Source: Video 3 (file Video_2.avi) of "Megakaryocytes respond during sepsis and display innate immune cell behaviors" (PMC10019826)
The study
The authors examine megakaryocytes in sepsis patients and test, in vitro, how megakaryocytes behave towards chemoattractants, microbial products and bacteria.

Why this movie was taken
It belongs to the microfluidic chemotaxis assays with Meg-01 cells, a human megakaryoblastic leukemia line. A circular well is primed with SDF1-α, the assay's positive-control chemoattractant (200 ng/mL in the methods). Cells are loaded outside, in the main channel. In this chamber design one side channel, with no comb, links the main channel to the well. Transmitted light is overlaid with Hoechst (blue, DNA). Single panel, no scale bar. The methods give one image every 10 min; the printed clock ends at 11:00, read as hours:minutes, which fits 67 frames, although the caption says 8 hours.

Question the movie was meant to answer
What do Meg-01 cells do at the side channel and in the well over time, and do their shape and Hoechst-stained contents change?

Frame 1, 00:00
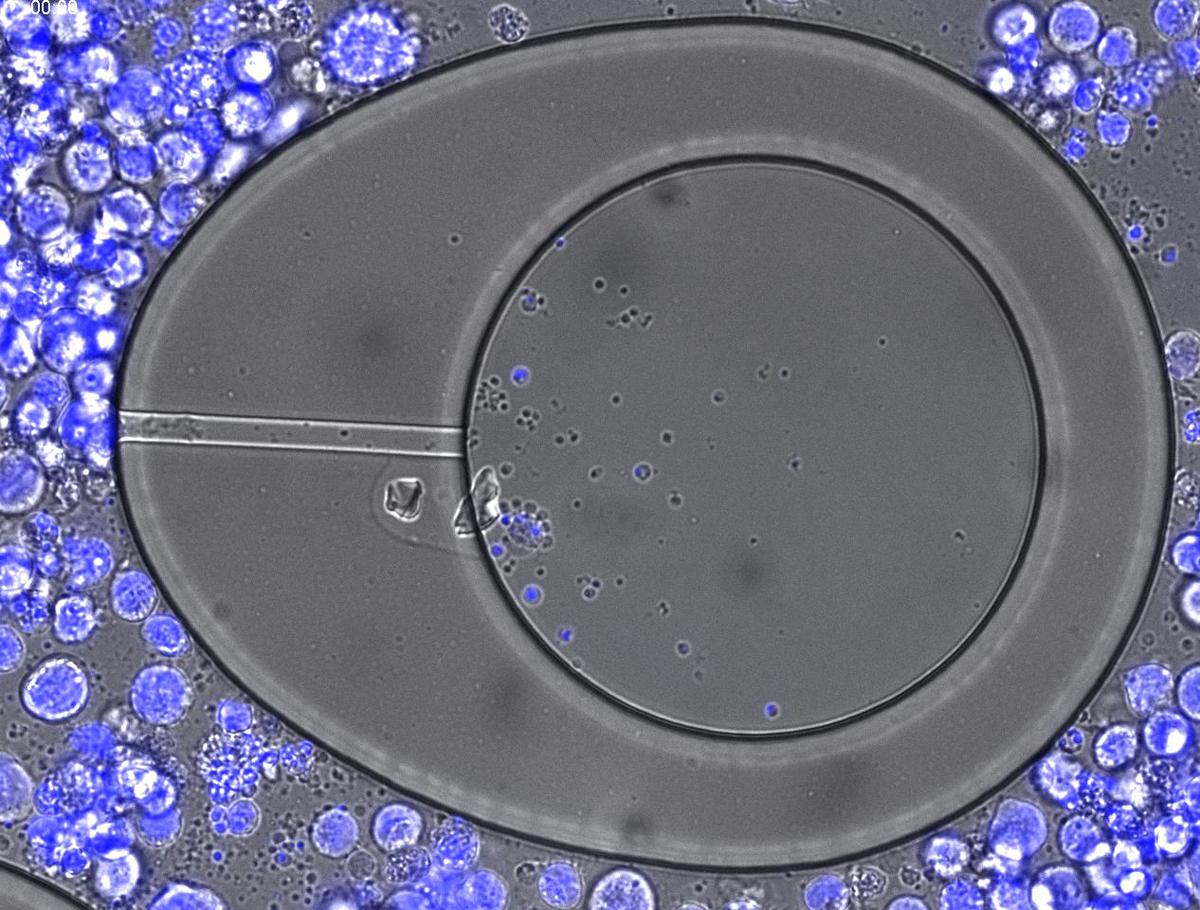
Meg-01 cells are leukemic megakaryoblasts, precursors that can become large and polyploid and can shed platelet-like particles. In marrow, megakaryocytes are known to sense SDF1-α through CXCR4, which draws them toward sinusoids, where they release platelets. Here the well stands in for that source: SDF1-α should diffuse out along the single side channel, giving cells at its mouth a directional cue. To follow it, a cell must polarize and squeeze its cytoplasm and nucleus through a passage narrower than many of the cells, so the assay probes both guidance and deformability.

The cells are crowded in the main channel, with a Hoechst-bright group pressed against the entrance. Granular, Hoechst-poor cytoplasm already fills about the first quarter of the passage, so one cell has probably begun to enter, nucleus last. Most cells outside are round and vary widely in size, and Hoechst fills much of many cell bodies, consistent with large nuclei. Others are clusters of small Hoechst-positive vesicles, probably fragmenting, apoptotic cells, though budding is possible.

The well holds small particles, some with Hoechst signal, and one granular cluster near the opening. An earlier recording of this same well shows their source: the well began almost empty, and a Meg-01 cell crossed the channel and later broke up into a cluster and scattered particles.

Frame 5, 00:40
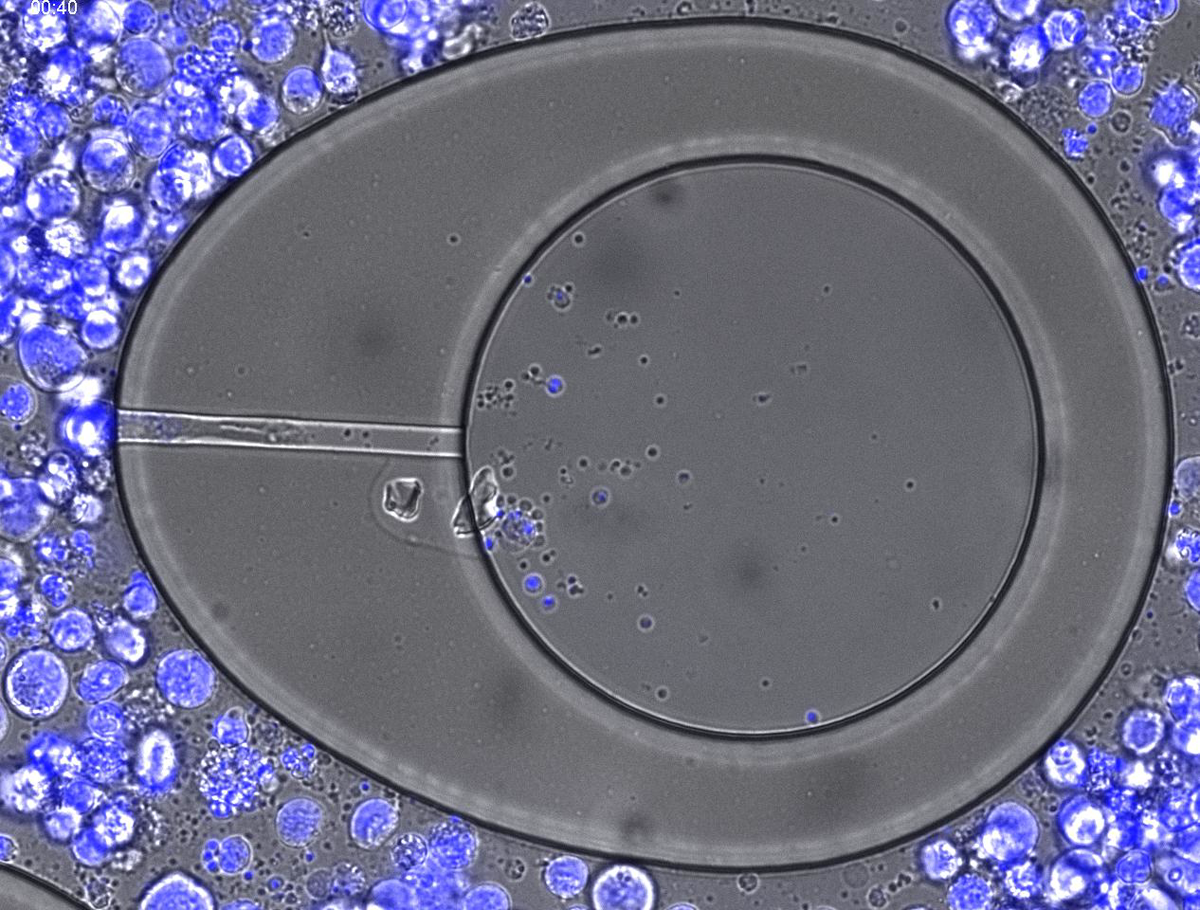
A Meg-01 cell at the entrance is probably pushing cytoplasm into the side channel while its nucleus stays outside. Granular, streaked material that filled about the first quarter of the passage now reaches just past halfway. Most of that gain came in the first 10–20 minutes, and the front then slowed. Its streaks change from frame to frame like the folds and ruffles of an active leading edge. Strong Hoechst signal stays in the rounded body at the mouth; only sparse specks have followed the cytoplasm a short way in.

Actin-driven protrusion toward SDF1-α could produce this. The bulky nucleus would be expected to lag, because in other cells it is the main limit on passage through small gaps (PMC4567073). Pressure or flow pushing soft cytoplasm inward is an alternative, and the join between body and extension is not resolved.

No intact cell has entered the well. Its small particles shift in mixed directions, more like passive drift than chemotaxis. Outside, a large Hoechst-positive vesicle cluster stays together, showing no dispersal yet.

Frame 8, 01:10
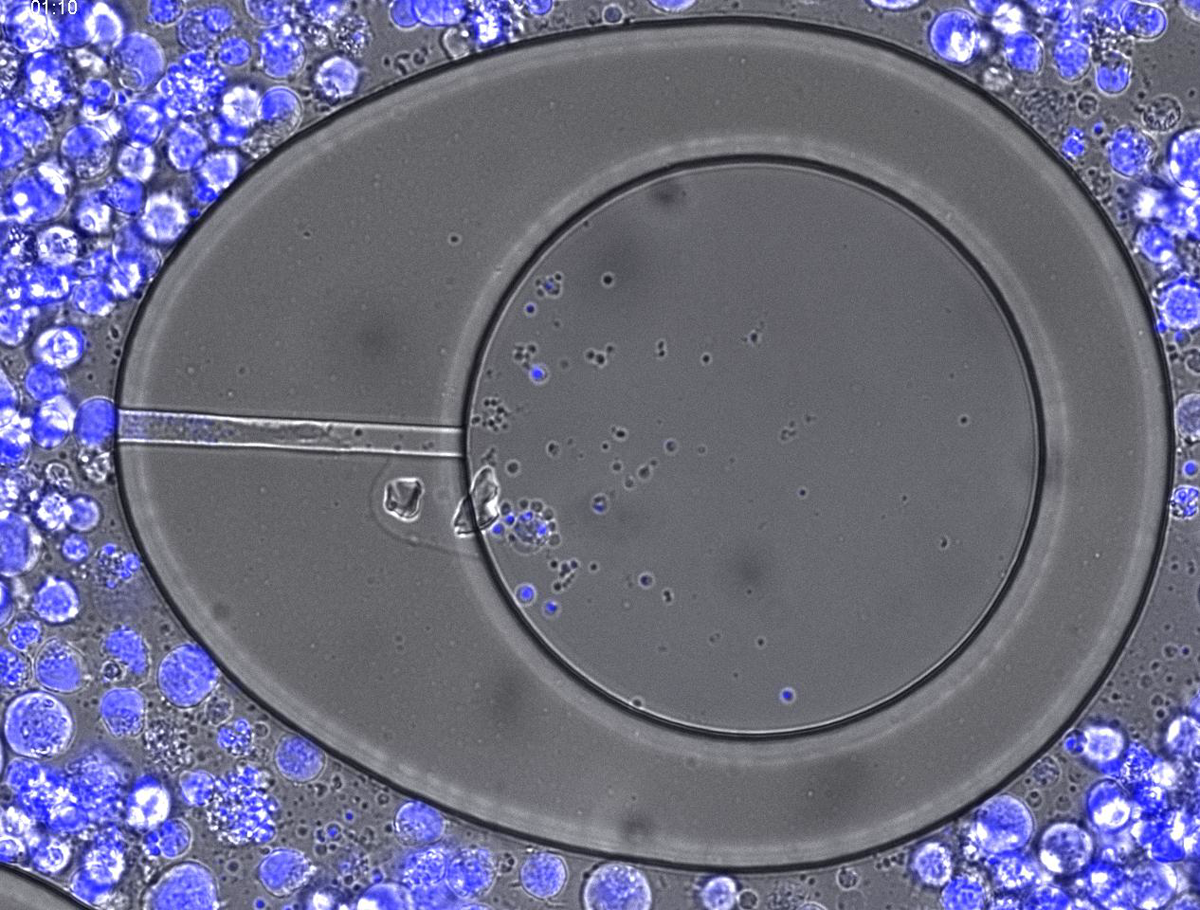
The entering Meg-01 cell keeps extending its leading cytoplasm toward the SDF1-α well, and Hoechst-positive granules are streaming in behind the edge. The front moves from about half to two-thirds of the passage, with streaks that keep reshaping as ruffles would. The granules spread from about the first sixth to the first third, in small steps, leaving an almost DNA-free zone at the front.

The nucleus probably still lies outside: a smooth, evenly stained rounded body remains pressed on the mouth, while the signal inside is discrete specks. These specks could be DNA-containing vesicles or dye taken up by organelles; Hoechst alone cannot say. They may be part of the same cell's cytoplasm, or material from a damaged cell ahead of a second one, since no membrane marker shows where one cell ends. Slow one-way advance fits a cell pulling itself forward, although pressure or slow flow could add to it.

Nothing has entered the well as an intact cell, and particles there keep drifting in mixed directions. Outside, the large vesicle cluster shifts along the wall as one unit, so its vesicles still adhere or remain enclosed together.

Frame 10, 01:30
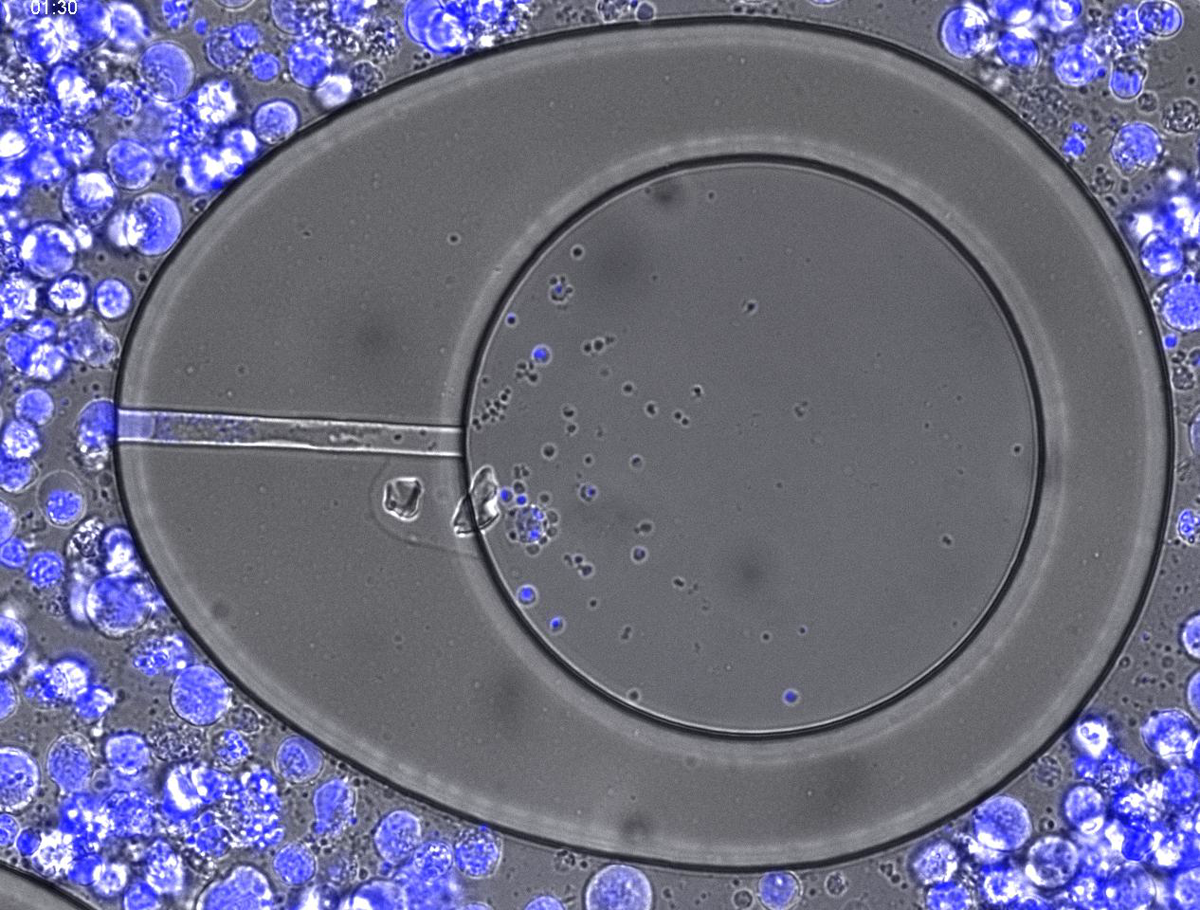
The nucleus of the entering Meg-01 cell is now probably starting through the mouth. A smooth, evenly Hoechst-stained plug fills roughly the first tenth of the passage and is continuous with the rounded body outside. A sharp, curved edge separates it from the granular cytoplasm ahead, as a nuclear boundary would, and no gap opens between them. In an earlier recording of this device a single cell crossed in the same order, with DNA-poor cytoplasm leading and a smooth nucleus behind. A second cell queued against the first is still possible without a membrane marker.

The cytoplasm stays ahead: Hoechst-positive granules reach nearly two-fifths of the passage, and the ruffled front moves slightly beyond two-thirds. Protrusion with the nucleus dragged behind could drive this, but pressure at the mouth could also push the nucleus and contents forward. The crowd outside reshuffles considerably, so it may contribute.

No intact cell has reached the well, where the granular cluster stays near the rim and loose particles drift without a shared direction.

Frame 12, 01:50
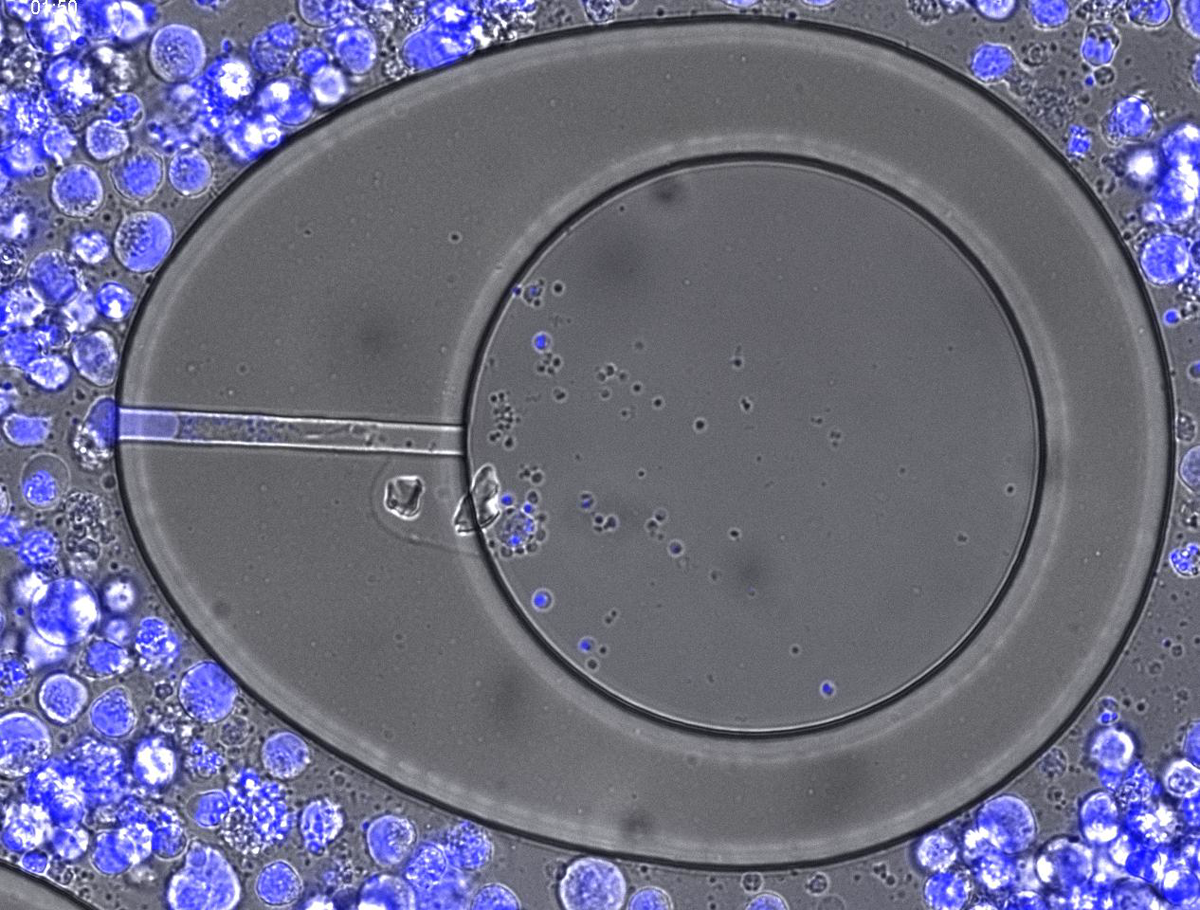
The Meg-01 cell is feeding its nucleus into the side channel behind a long cytoplasmic front. The smooth Hoechst-stained body advances from about one-tenth to one-sixth of the passage, more in the first 10 minutes than in the second, and ends in a rounded cap. The stained dome at the mouth narrows and is continuous with this plug, so they are probably one nucleus straddling the entrance.

The granular cytoplasm ahead advances with the nucleus and stays in contact with its cap. Its Hoechst-positive granules approach halfway. Farther on, the Hoechst-poor front keeps folding into changing ridges near three-quarters of the passage, as a ruffling leading edge would. Such reshaping is hard to explain by rigid pushing alone, though pressure on the soft contents may still help the nucleus in.

No intact cell reaches the SDF1-α well, where particles still drift in mixed directions. Outside, the large vesicle cluster remains together.

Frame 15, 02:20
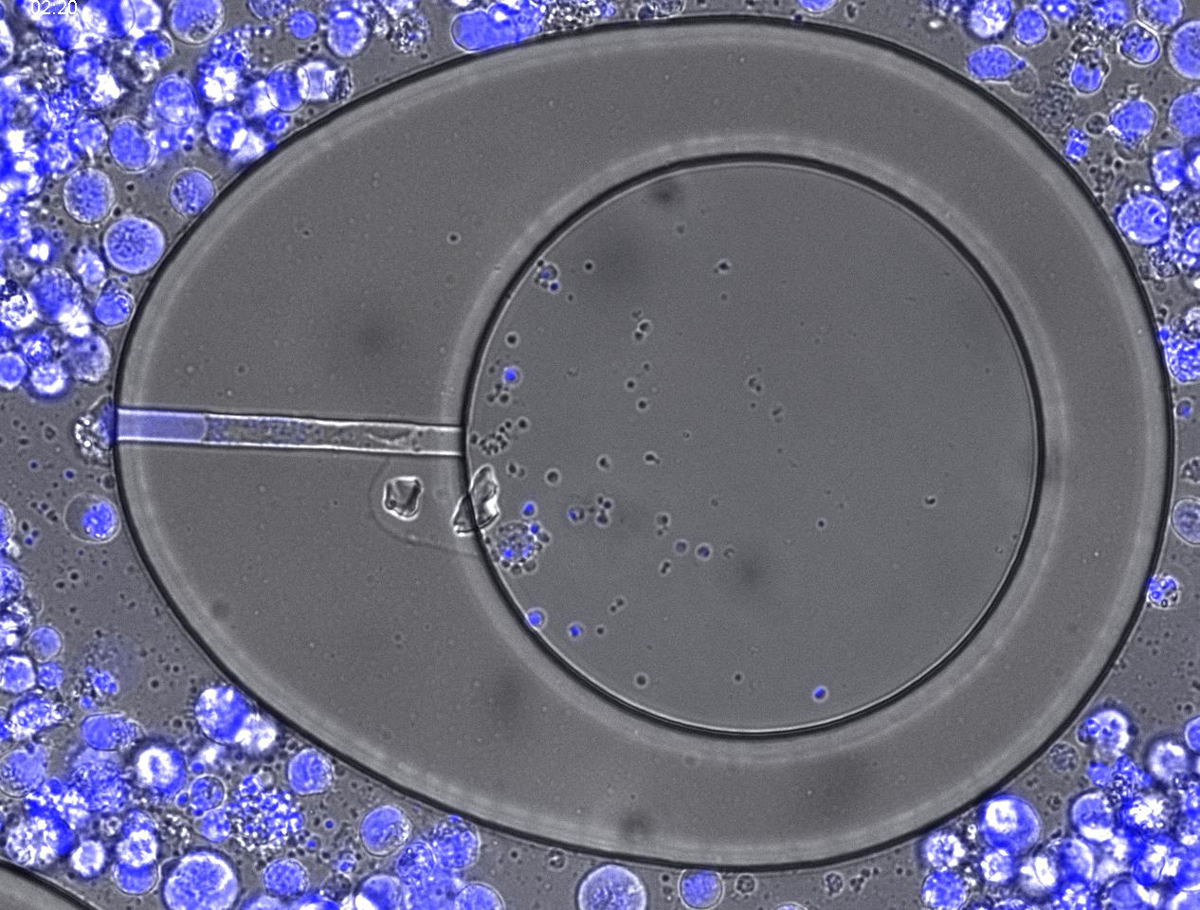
The Meg-01 cell keeps transferring its nucleus into the side channel, and crowd pressure now looks a less likely cause. The smooth Hoechst-stained front moves steadily from about one-sixth to one-quarter of the passage, while the stained dome outside shrinks to a small cap. This happens as the neighbouring cells pull away and leave the entrance almost clear. Traction by the cytoplasm ahead, moving up the SDF1-α gradient, would fit, but so would slow fluid flow or a pressure difference across the cell.

The leading edge behaves dynamically. It surges from about three-quarters to nine-tenths of the passage by 02:00, eases back, then stands near 88%, its folds re-forming each time. Hoechst-positive granules behind it pass halfway. Extension, partial retraction and renewed extension resemble active protrusion more than debris moved by a piston.

A granular, Hoechst-poor cluster stays at the mouth, perhaps attached debris or a remnant of trailing cytoplasm. No intact cell reaches the well, where particles still drift without a common heading.

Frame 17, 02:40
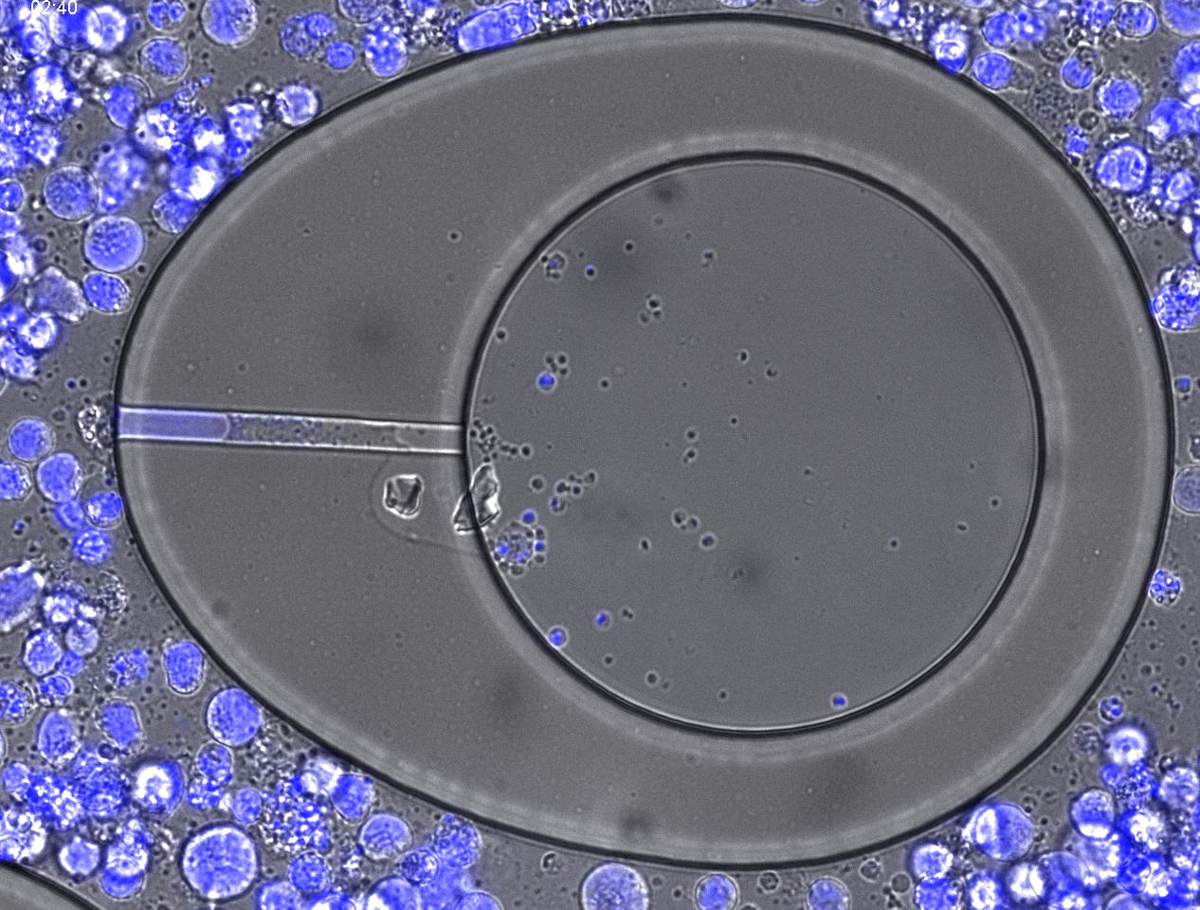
The Meg-01 cell has now brought essentially its whole nucleus into the side channel while its leading edge pulls back. The rounded Hoechst-stained front advances from about one-quarter to nearly one-third of the passage, as the last stained cap outside disappears. Because this continues with no crowd pressing on the entrance, direct crowding is a weaker explanation still; cytoplasmic traction and slow flow remain possible.

At the front, the ruffled folds give way to a smooth curved margin just past four-fifths of the passage, several percent behind where the edge stood at 02:20. The cytoplasm between this margin and the nucleus therefore shortens. Contraction pulling front and nucleus toward each other would explain opposite movements, which neither uniform flow nor a simple push from behind predicts.

The granular, Hoechst-poor cluster stays at the mouth with little visible connection to the nucleus, so it is more likely debris or material left behind than a tail being drawn in. No intact cell enters the well, where particles still drift in mixed directions.

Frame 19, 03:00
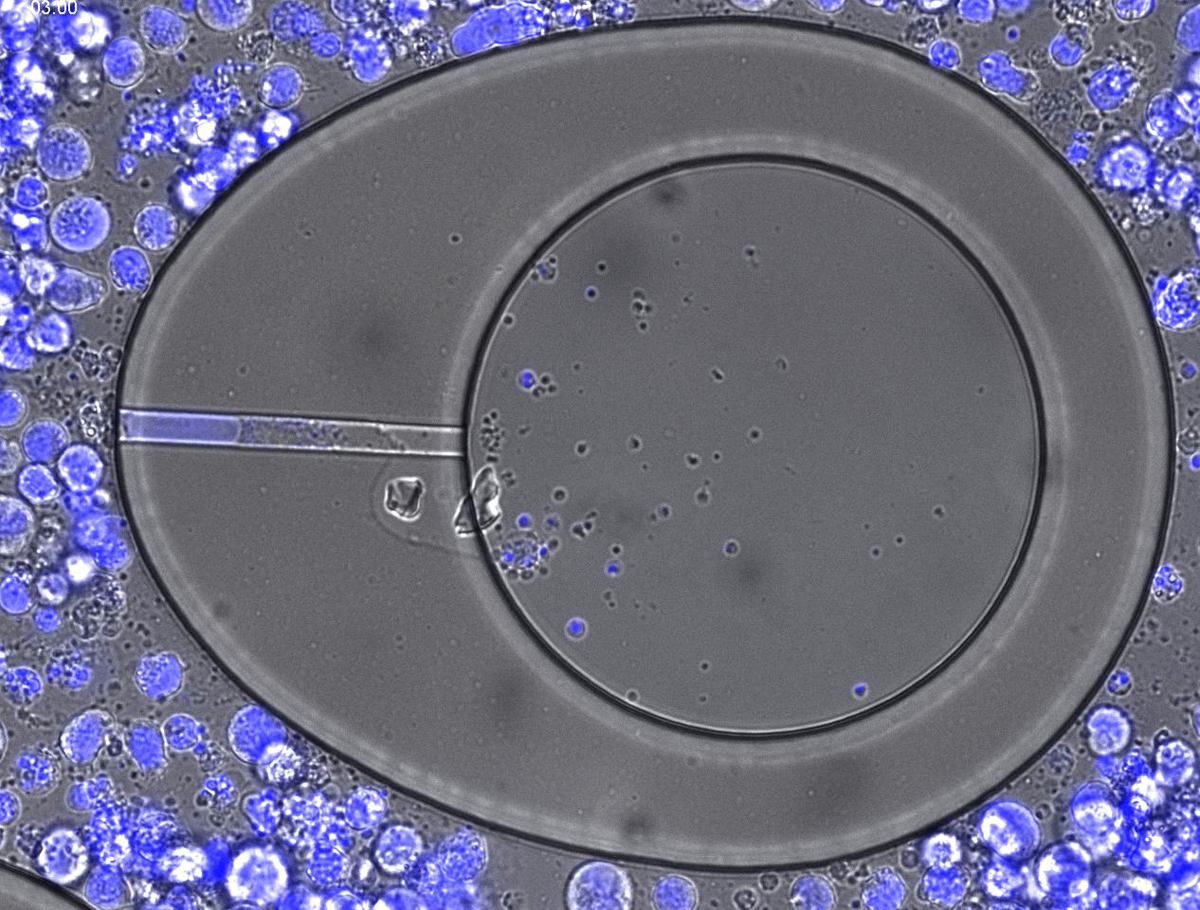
The Meg-01 cell's nucleus is now wholly confined in the side channel, but it is slowing. Its Hoechst-stained front moves from nearly one-third to just over one-third of the passage, well under the gain of the previous interval. A faintly paler, rounded margin just inside the mouth hints that its rear is starting to clear the entrance.

The cell's front is still drawing back slightly. Its smooth margin tilts from a curve into an oblique edge, lying around four-fifths of the passage, while Hoechst-positive granules inch to about three-fifths. Nucleus and front have thus moved closer for more than half an hour, shortening the cytoplasm between them. The nucleus may be slowing because its pull from the front is slackening, because its full length now rubs on the walls, or because any pressure behind it is falling.

Outside, other cells shift nearer the mouth, but none enters. The well gains no intact cell.

